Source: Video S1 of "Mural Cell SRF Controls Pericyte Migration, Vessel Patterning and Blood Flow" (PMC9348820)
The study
The authors delete the transcription factor SRF in mouse mural cells (pericytes and vascular smooth muscle cells) and study the consequences in retinal blood vessels and in cultured cells.

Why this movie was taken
It is a scratch wound migration assay on primary pericytes isolated from mouse brain (pBPCs). A cell-free gap runs horizontally between an upper and a lower cell sheet. Two cultures are shown side by side: control (left, labelled Ctrl) and Srf-KO (right, labelled Srf-KO). Srf was deleted in culture by exposing floxed cells to Tat-Cre, a membrane-permeable Cre recombinase. Both cultures were given PDGFB, a growth factor, to stimulate migration. The single grey channel is SiR-Actin, a live dye for F-actin; brighter means more dye signal. The related still figure shows confocal images 20 h after the scratch, but the movie's frame interval and total duration are not stated, and no clock or scale bar is visible in the frames seen.

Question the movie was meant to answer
Does loss of SRF affect how pericytes move into the gap, and how do cell shape and the actin signal compare between the two cultures over time?

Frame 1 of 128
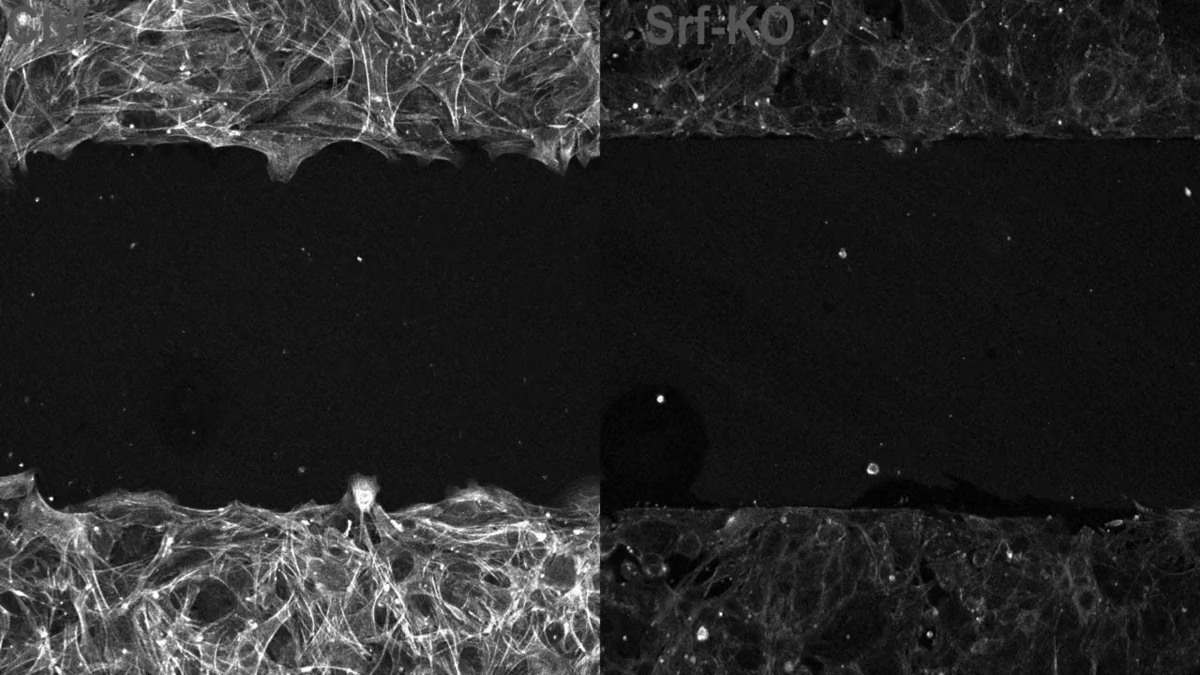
Pericytes, the contractile cells that wrap capillaries, are recruited to growing vessels in vivo by endothelial PDGFB acting on PDGFRβ. Here PDGFB in the medium stimulates brain pericytes to migrate into a cell-free gap. To crawl, a cell pushes out its front by actin polymerisation, grips the substrate through adhesions, and pulls its body forward with actomyosin. SRF helps supply that machinery: in other cells, when free actin monomer falls, its cofactors MRTF-A/B enter the nucleus and SRF switches on actin and contractile and adhesion genes. The movie asks whether pericytes lacking SRF can still invade.

The gap is open in both cultures, but the actin already differs. Control pericytes are packed with thick, crisscrossing SiR-Actin bundles, probably contractile stress fibres. Their border is scalloped, with broad triangular protrusions separated by concave arcs, as expected if tension pulls the free edge taut between adhesions, so some cells have probably begun to advance. Srf-KO pericytes form a sheet too, but with weak signal, fine sparse fibres and a nearly straight edge with few protrusions. This fits reduced F-actin after SRF loss, although dye uptake could contribute. One frame cannot show whether they move more slowly.

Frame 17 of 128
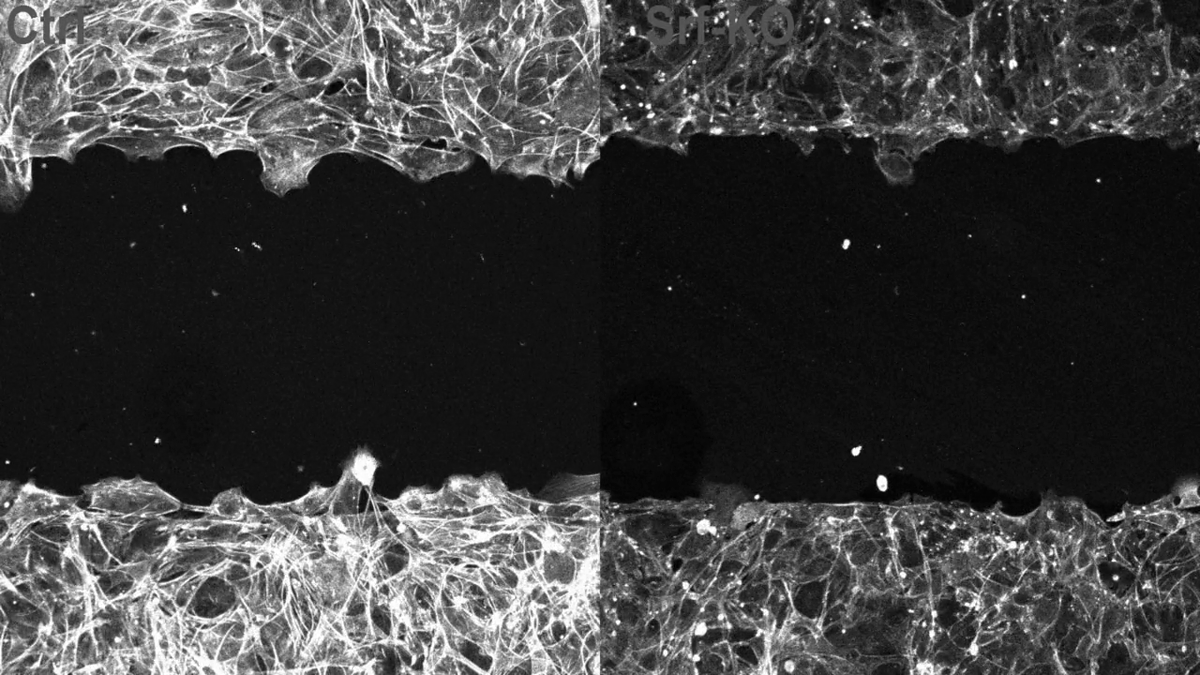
Both pericyte sheets have begun to invade at about the same pace: each gap narrows by only a few percent of its starting width. Control cells extend as a broad front: several neighbours along each margin push out short, blunt lobes while thick bundles persist just behind them, many running along the edge. One compact, actin-rich cell on the lower margin edges forward while strands behind it stay stretched to the sheet, suggesting that adhesion and tension hold it back.

Srf-KO pericytes can protrude too: one rounded lobe grows steadily from the upper margin, and smaller bumps now break up the once-straight edge. Its early straightness therefore did not mean they could not extend a front.

SiR-Actin signal rises throughout both sheets, far from the wound as well, so progressive dye loading, as seen with this dye in other living tissue [PMC8303455], is more likely than a wound response. The rise is proportionally much steeper in Srf-KO, so part of the extreme difference at the start was probably slower labelling, although PDGFB-driven actin assembly could add. Srf-KO cells still carry only about half the control signal, with fine fibres and increasingly conspicuous bright puncta, possibly actin clumps, dye-filled vesicles or dying-cell fragments.

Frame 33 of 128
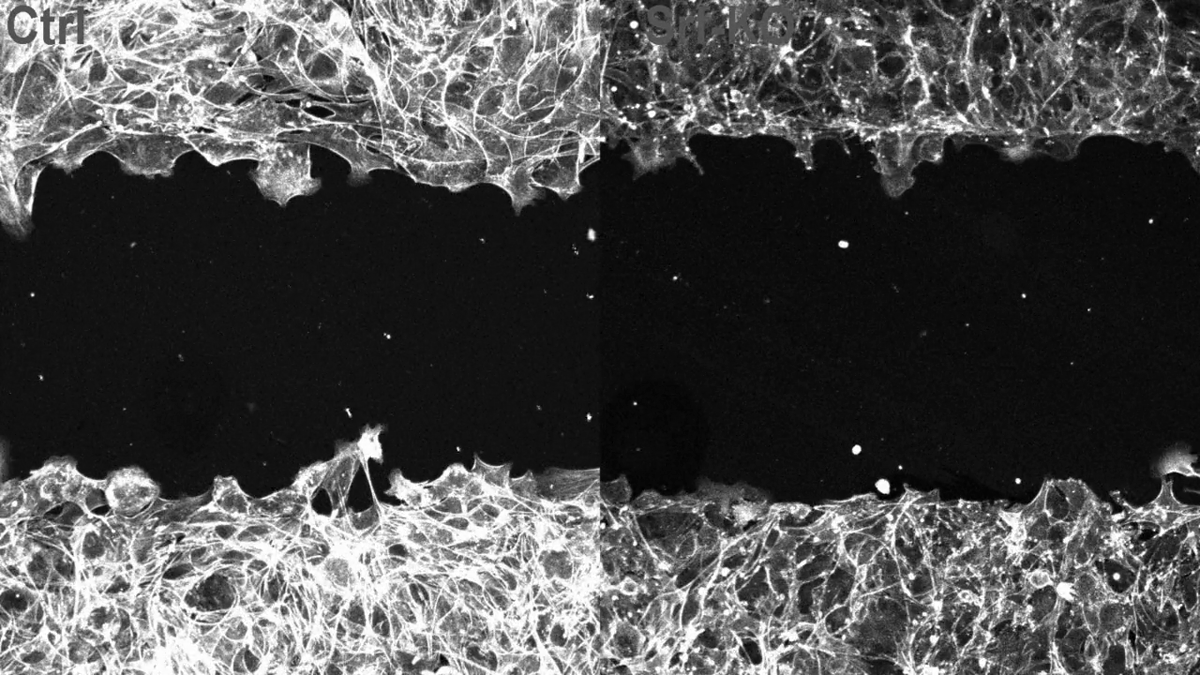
Control pericytes are now pulling loose from their neighbours as well as pushing forward. One cell lying flat along the lower margin loses its hold at one end, shortens by about a third within roughly four frames, then goes on gathering into a compact body with a bright actin rim, leaving fine strands where the end had been. Release of a tense, anchored cell fits the first retraction and supports the idea of tension along the edge; the slower gathering looks more like active contraction than elastic recoil. The leading cell creeps forward with neighbours alongside; holes open behind it, crossed by taut actin-rich strands, so rear attachments probably still limit its advance. Along the upper margin, broad lobes lengthen modestly.

Srf-KO pericytes also become more active: the upper lobe extends and sharpens, several notches and pointed projections appear, and a lower-margin cell reaches out on a narrow stalk. They can therefore still protrude and stretch. Control leads only slightly, closing about 9% of its starting gap in this interval against about 6% in Srf-KO, and roughly half of the Srf-KO front is still near its starting line.

SiR-Actin still brightens in both sheets. Several bright clumps over the Srf-KO cells come and go, so these at least are probably loose debris rather than actin structures.

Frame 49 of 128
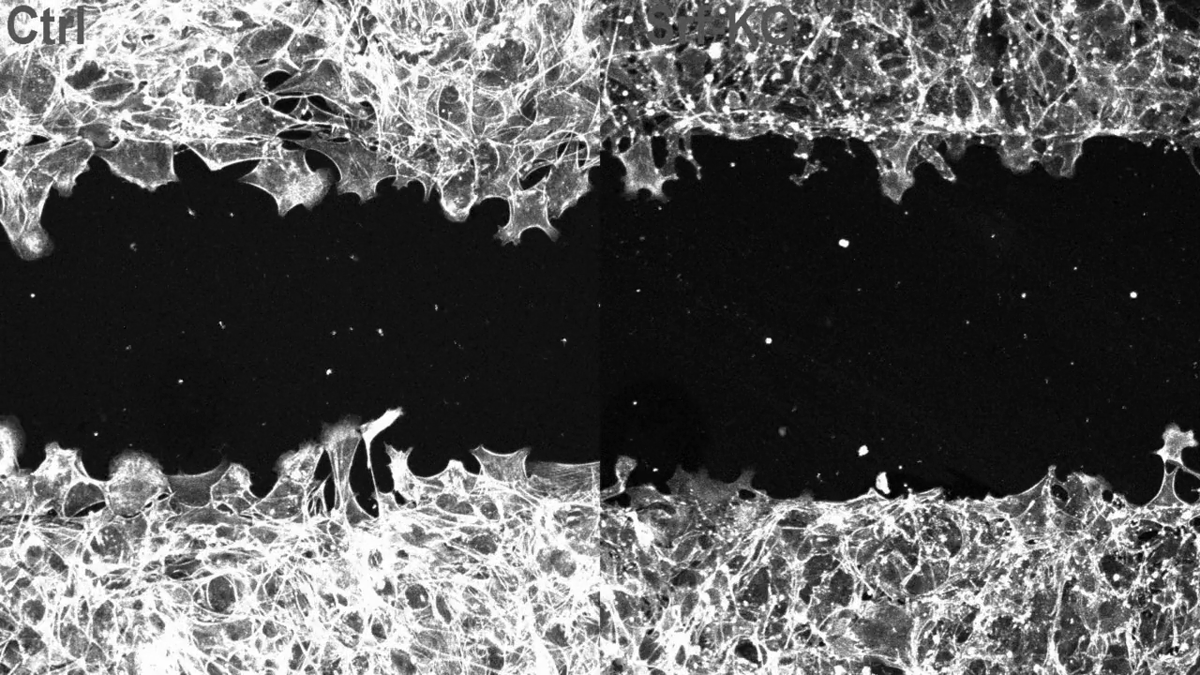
Control pericytes are shifting from stretching the margin to advancing as partly separate cells, and their lead is becoming clear: they close about 11% of their starting gap in this interval, against about 4% in Srf-KO. Along the upper edge, lobes lengthen into angular cells with concave sides, still anchored to the sheet, while gaps persist among cells behind them. On the lower edge, the rounded, bright-rimmed cell that contracted earlier spreads again behind a soft fringe, so its contraction was reversible. The lead cell draws out into a bright, narrow body on a thin tether, and its neighbour follows with a broad front, probably a lamellipodium driven by branched actin.

The Srf-KO front has slowed. Its upper lobe has nearly stalled, and nearby cells make thin, beaded projections, one of which loses its visible actin link to its base and is left as a separate piece. Yet another upper-edge cell keeps lengthening, and the stalked lower cell climbs farther and spreads into a star shape, so individual cells can advance without SRF, assuming they were fully deleted. Too little actomyosin or adhesion machinery could make such advances rarer, but this movie cannot separate those causes.

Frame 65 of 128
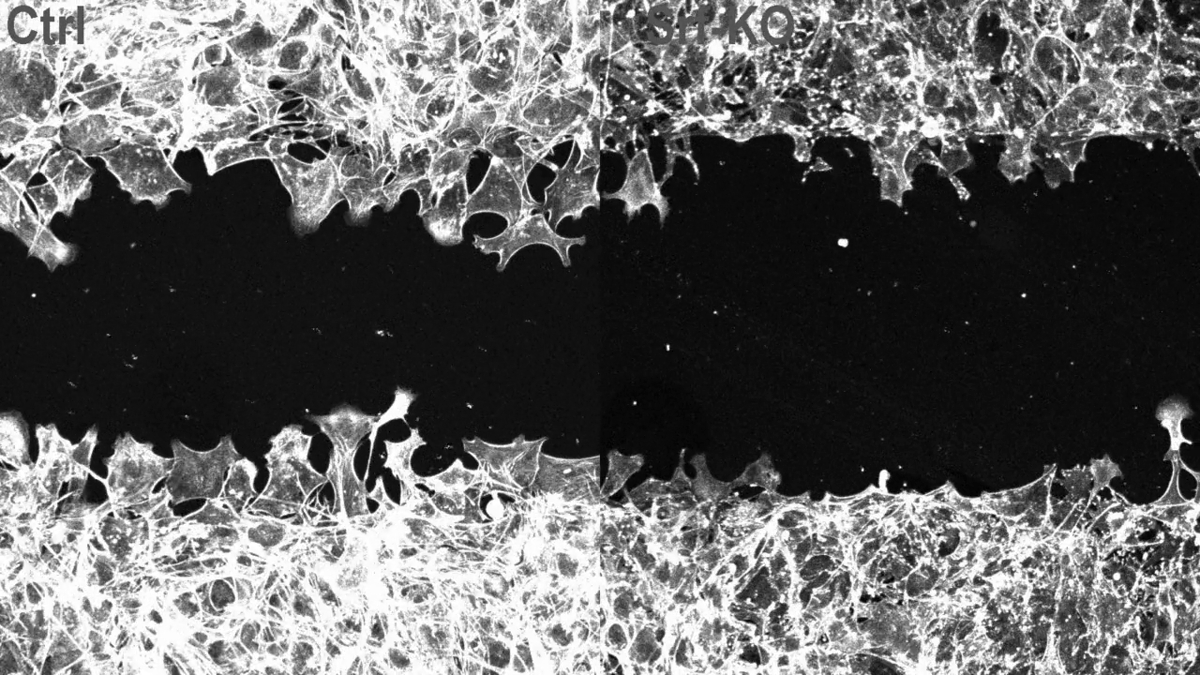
Control pericytes now advance as a loosely linked group and narrow the gap from both sides. On the upper edge, one cell first extends its soft, probably lamellipodial fringe sideways; after it meets its neighbour, the fringe turns into the gap. That sequence resembles contact inhibition of locomotion, known in fibroblasts and neural crest cells [PMC4552721], which would steer cells toward free space. Nearby, a leader advances with concave, actin-lined sides as followers spread behind it, still joined around open holes. On the lower edge, a flat, dim cell trades its smooth arc for several points, while the tethered lead cell gains only a little ground, so attachment probably still slows it.

The Srf-KO front keeps creeping, but at less than half the control pace, and its median edge has moved only about half as far. The stalked cell continues forward with a rounded, fringed head, and an upper-edge cell lengthens, but neighbours rarely fill in behind such cells. Because both cultures set off at similar speed, the deficit looks less like an inability to protrude than a failure to turn protrusion into sustained movement of the body, perhaps through weak adhesion or traction; endothelial cells lacking SRF do lose normal cell-cell and cell-matrix contacts [PMC3065428].

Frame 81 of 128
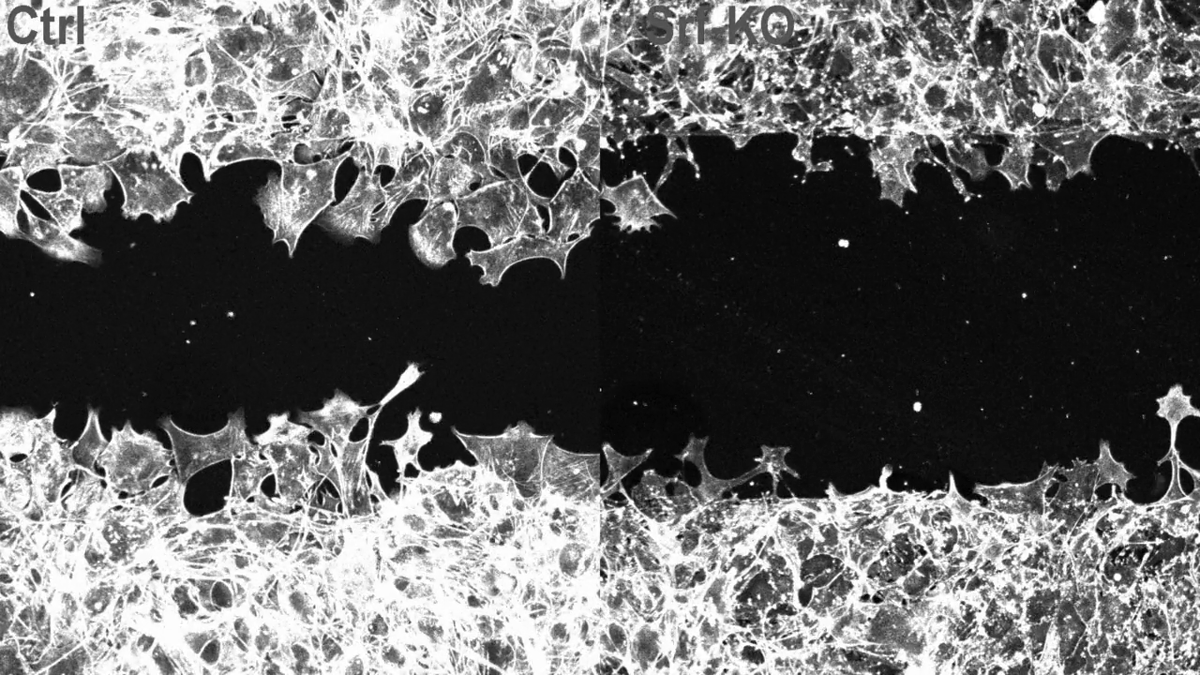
Control pericytes keep advancing by coupling new protrusion to release at the rear. On the lower margin, the flat, dim cell moves outward as a hole opens and widens behind it, leaving it stretched between side contacts with concave, actin-lined edges front and back. The tethered leader gains ground as its tether lengthens, still attached. On the upper margin, one leader's fringe shifts from its tip to its flank facing open space while the tip sharpens, probably because that point stays anchored as branched-actin growth moves elsewhere. Holes enlarge behind it too.

In Srf-KO, the lengthening cell on the upper margin breaks free at its rear. Its tail is drawn into a thin tether that snaps from one frame to the next; the pointed rear flattens at once, a second thread then breaks into beads, and the cell spreads as a spiky star farther into the gap, touched only by neighbours at its sides. So at least some cells in this culture can build tension and move the whole body, though they may have escaped deletion. The stalked cell's rounded head turns angular with little net advance, and the Srf-KO front as a whole gains only a little over a third as much ground as control, so sustained advance remains uncommon.

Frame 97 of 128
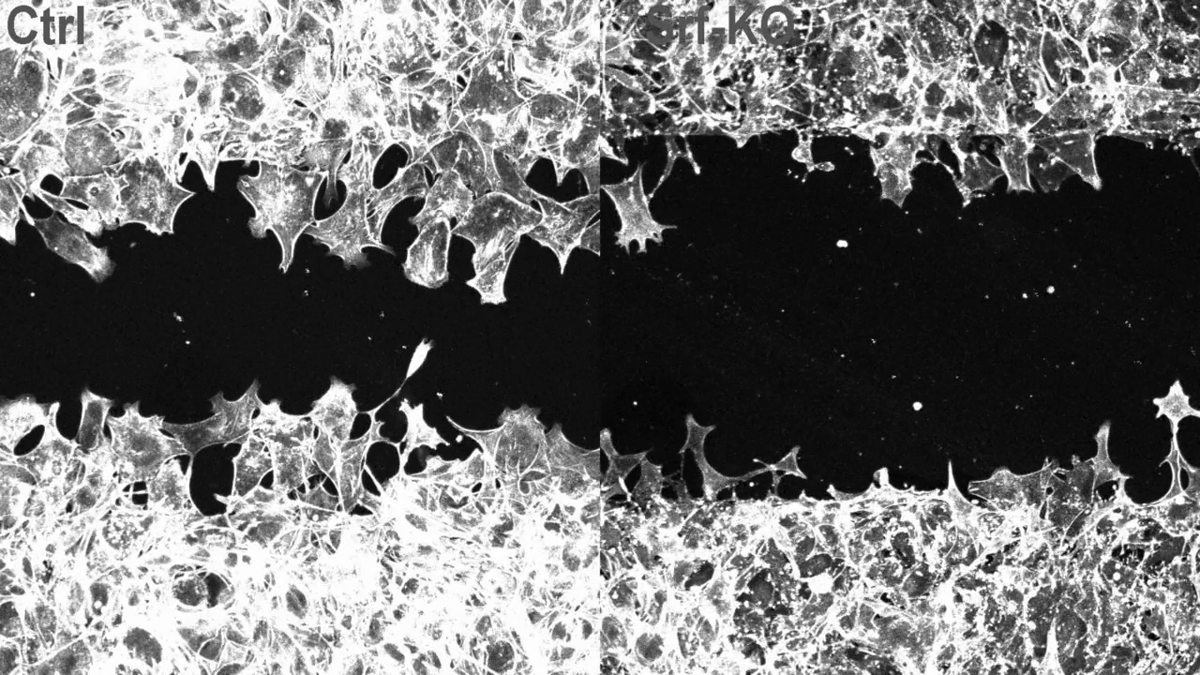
Control pericytes are now converting sideways stretch into directed advance. On the lower margin, the flat, dim cell breaks its near-symmetrical spread: one shoulder draws in while the other grows a fringed, pointed front, as expected when one protrusion wins and the opposite side contracts. A wide leader on the upper margin likewise narrows and pushes a blunt process into the gap. The pointed leader gains little. Its tip thins to a stalk and its flank fringe gives way to short spikes, fitting an anchored tip with weakening lamellipodial growth. The tethered cell creeps on, trailing a longer, finer tether, so the opposing leaders are drawing close.

In Srf-KO, the star-shaped upper cell advances behind a broad, spiky front, but it also puts a point back out toward the sheet and keeps a neighbour's arm on its flank, so part of its change is elongation rather than travel. A few lower cells reach farther, but the stalked cell hardly moves, and the gap closes by only about 2% of its starting width, against about 7% in control. Individual motility therefore persists, while recruitment of many cells into advance remains deficient.

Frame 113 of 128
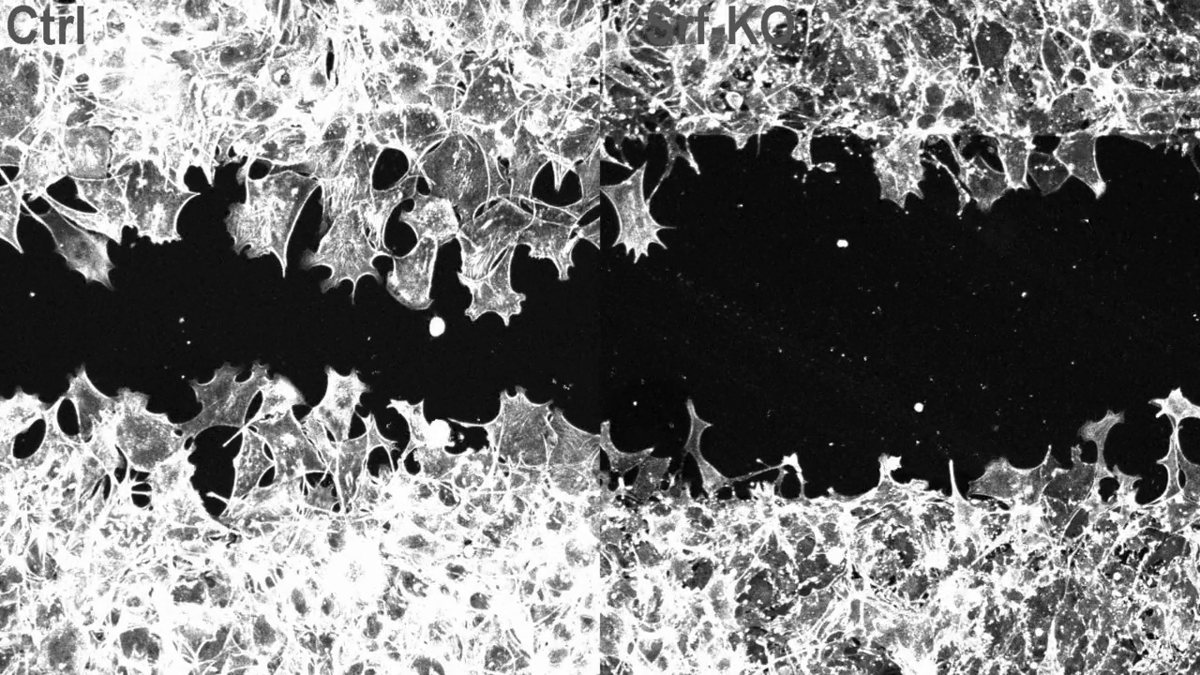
Control pericytes keep narrowing the gap, and the long-tethered leader suddenly changes state. It stays elongated for most of the interval, then its tether breaks between one frame and the next near the anchoring end, leaving a stub on the cell behind; the leader loses its shape at the same moment and is a compact, bright ball one frame later, still within the gap. That timing favours a tense tether giving way and the cell contracting on weak front adhesions. Detachment and death remain possible, mitotic rounding less so, and its forward position may not last. Around it, upper leaders push out blunt or spiky fronts. The pointed cell's tip barely moves while its body broadens toward it and a cleft opens along its taut flank, strengthening the case that the tip is anchored and that lamellipodial growth had only paused. The flat, dim lower cell moves outward behind a wider, multi-lobed front as its rear narrows.

Srf-KO cells mostly remodel in place. The upper star gains little, the stalked cell makes no headway, and a few arms thin or shift. The exception is a lower cell that fans its tip into a broad, fringed head while the trunk behind it narrows. Protrusion thus continues with little net advance of the front, consistent with weak traction or adhesion.

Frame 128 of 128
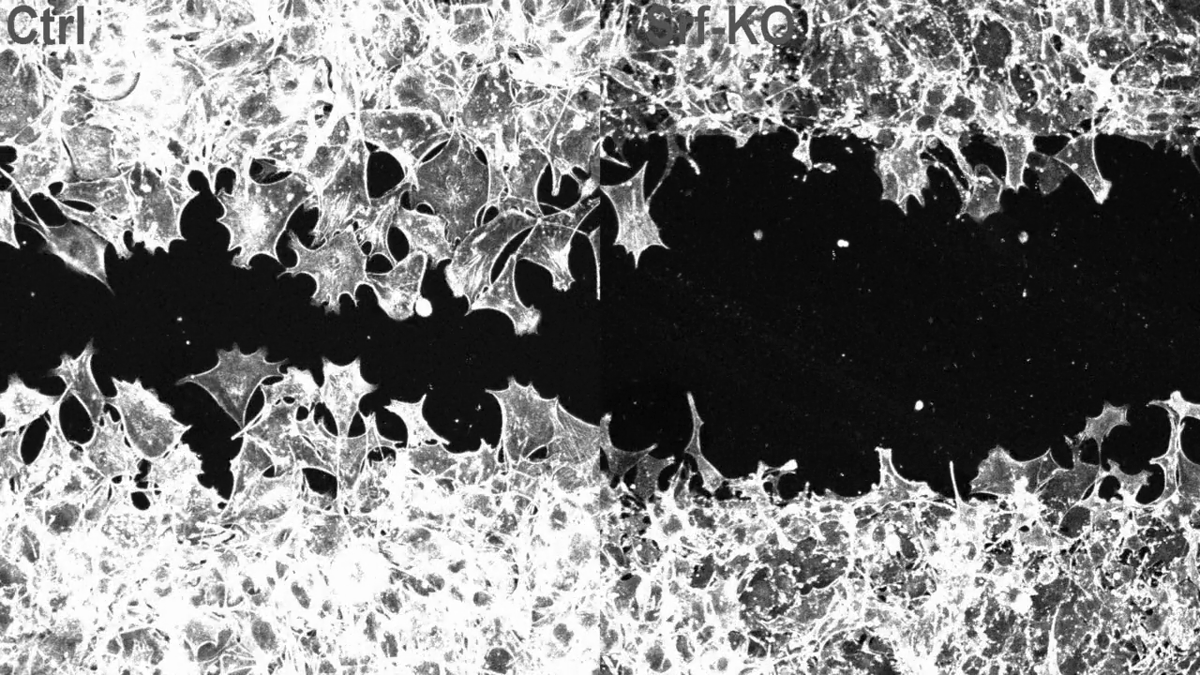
Control pericytes finish the movie still closing the gap, by releasing old contacts as they spread. The flat, dim lower cell frees one side, swings that corner forward and draws its rear into a narrow tail, giving the fan-and-tail shape of a polarised crawler. On the upper margin, a neighbour spreads sideways until its arm reaches the stuck tip, which then shortens and broadens into a scalloped edge, so that anchor was temporary; contact may have helped release it.

The balled-up leader stays compact, without visible division or respreading. It sits still until an upper cell reaches it, then shifts toward that cell's body, perhaps carried by rearward actin flow. Detachment or death now seems likelier than mitosis.

The Srf-KO front has almost stopped: its gap closes by about 1% in this interval, against about 7% in control. The star gains almost no ground, yet one lower cell draws most of its body into its advanced head until only a thread links it to the sheet, so whole-body movement still occurs in single cells. Overall, SRF loss leaves protrusion possible but makes sustained, many-cell advance rare, alongside finer, dimmer F-actin. Weak traction or adhesion would fit, though altered proliferation or survival could contribute.

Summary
Pericytes crawl by coupling actin-driven protrusion to adhesion, actomyosin pulling and rear release; SRF is known from other cells to supply actin, contractile and adhesion genes. At frame 1 control cells already have dense actin bundles and a scalloped, probably tense margin, while Srf-KO cells have finer, dimmer fibres and a nearly straight edge. Both margins first advance at about the same pace, and at frame 33 control leads only slightly. After that the cultures part. Control pericytes keep up their pace as a loose network: leaders spread, followers move up, and holes open between cells still joined by actin-rich strands. The Srf-KO front slows steadily and has almost stopped by the end. Between frames 108 and 109 one control leader's tether breaks and the cell balls up, yet neighbours keep advancing. By frame 128 the control gap is roughly a third of its starting width but not closed, while the Srf-KO gap is still about 70% of its own. A few Srf-KO cells stretch or advance, including the star-shaped upper cell, but the typical edge has moved only about 40% as far as in control. SiR-Actin signal rises in both sheets, probably largely through dye loading.

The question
The movie answers partly. It clearly shows less gap invasion in the Srf-KO culture: similar starting gaps and similar early speeds diverge from about frame 33 and differ strongly at frame 128. The deficit is therefore in sustaining advance, not in starting it. Cell shape also differs. Control leaders become broad, angular cells with followers, whereas most Srf-KO edge cells shift little and a few form narrow arms, stalks or stars. Srf-KO actin signal is weaker and finer. Frame 1 exaggerates the difference, because Srf-KO signal then climbs faster; by frames 9–17, with little saturation, it is a little under half of control. Later saturation hides bundles and prevents fair intensity comparison. One wound per condition, unverified deletion and possible differences in dye uptake, proliferation or survival limit the conclusion. The movie does not reveal the mechanism.

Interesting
1. A few Srf-KO cells move their whole body while most neighbours lag. The upper star's rear tether snaps between frames 78 and 79 and its rear edge flattens at once, so it was under tension; a lower cell thins its trunk to a thread by frame 128. They may have escaped deletion, or some traction may be SRF-independent. The heterogeneity is clear; its cause is not. Staining the same cells for SRF after imaging, or using a Cre reporter, would test this.

2. Srf-KO sheets carry many bright puncta, conspicuous by frames 9–17. Some that moved were probably debris; persistent ones could be actin aggregates, dye-filled vesicles or dying-cell fragments. Thin, beaded Srf-KO projections also break into separate pieces (around frames 49–57), which shows one source of fragments. I am confident they are there, but not what most of them are. Phalloidin with lysosomal and cleaved-caspase-3 staining would help separate these.

3. A control fringe extends sideways, meets a neighbour, then turns into the gap (between frames 49 and 65). This resembles contact inhibition of locomotion, which could steer pericytes toward free space. With one example, confidence is low. Tracking collisions between sparse control and Srf-KO cells, with Rac activity reporters, would show whether contact redirects protrusion and whether that needs SRF.

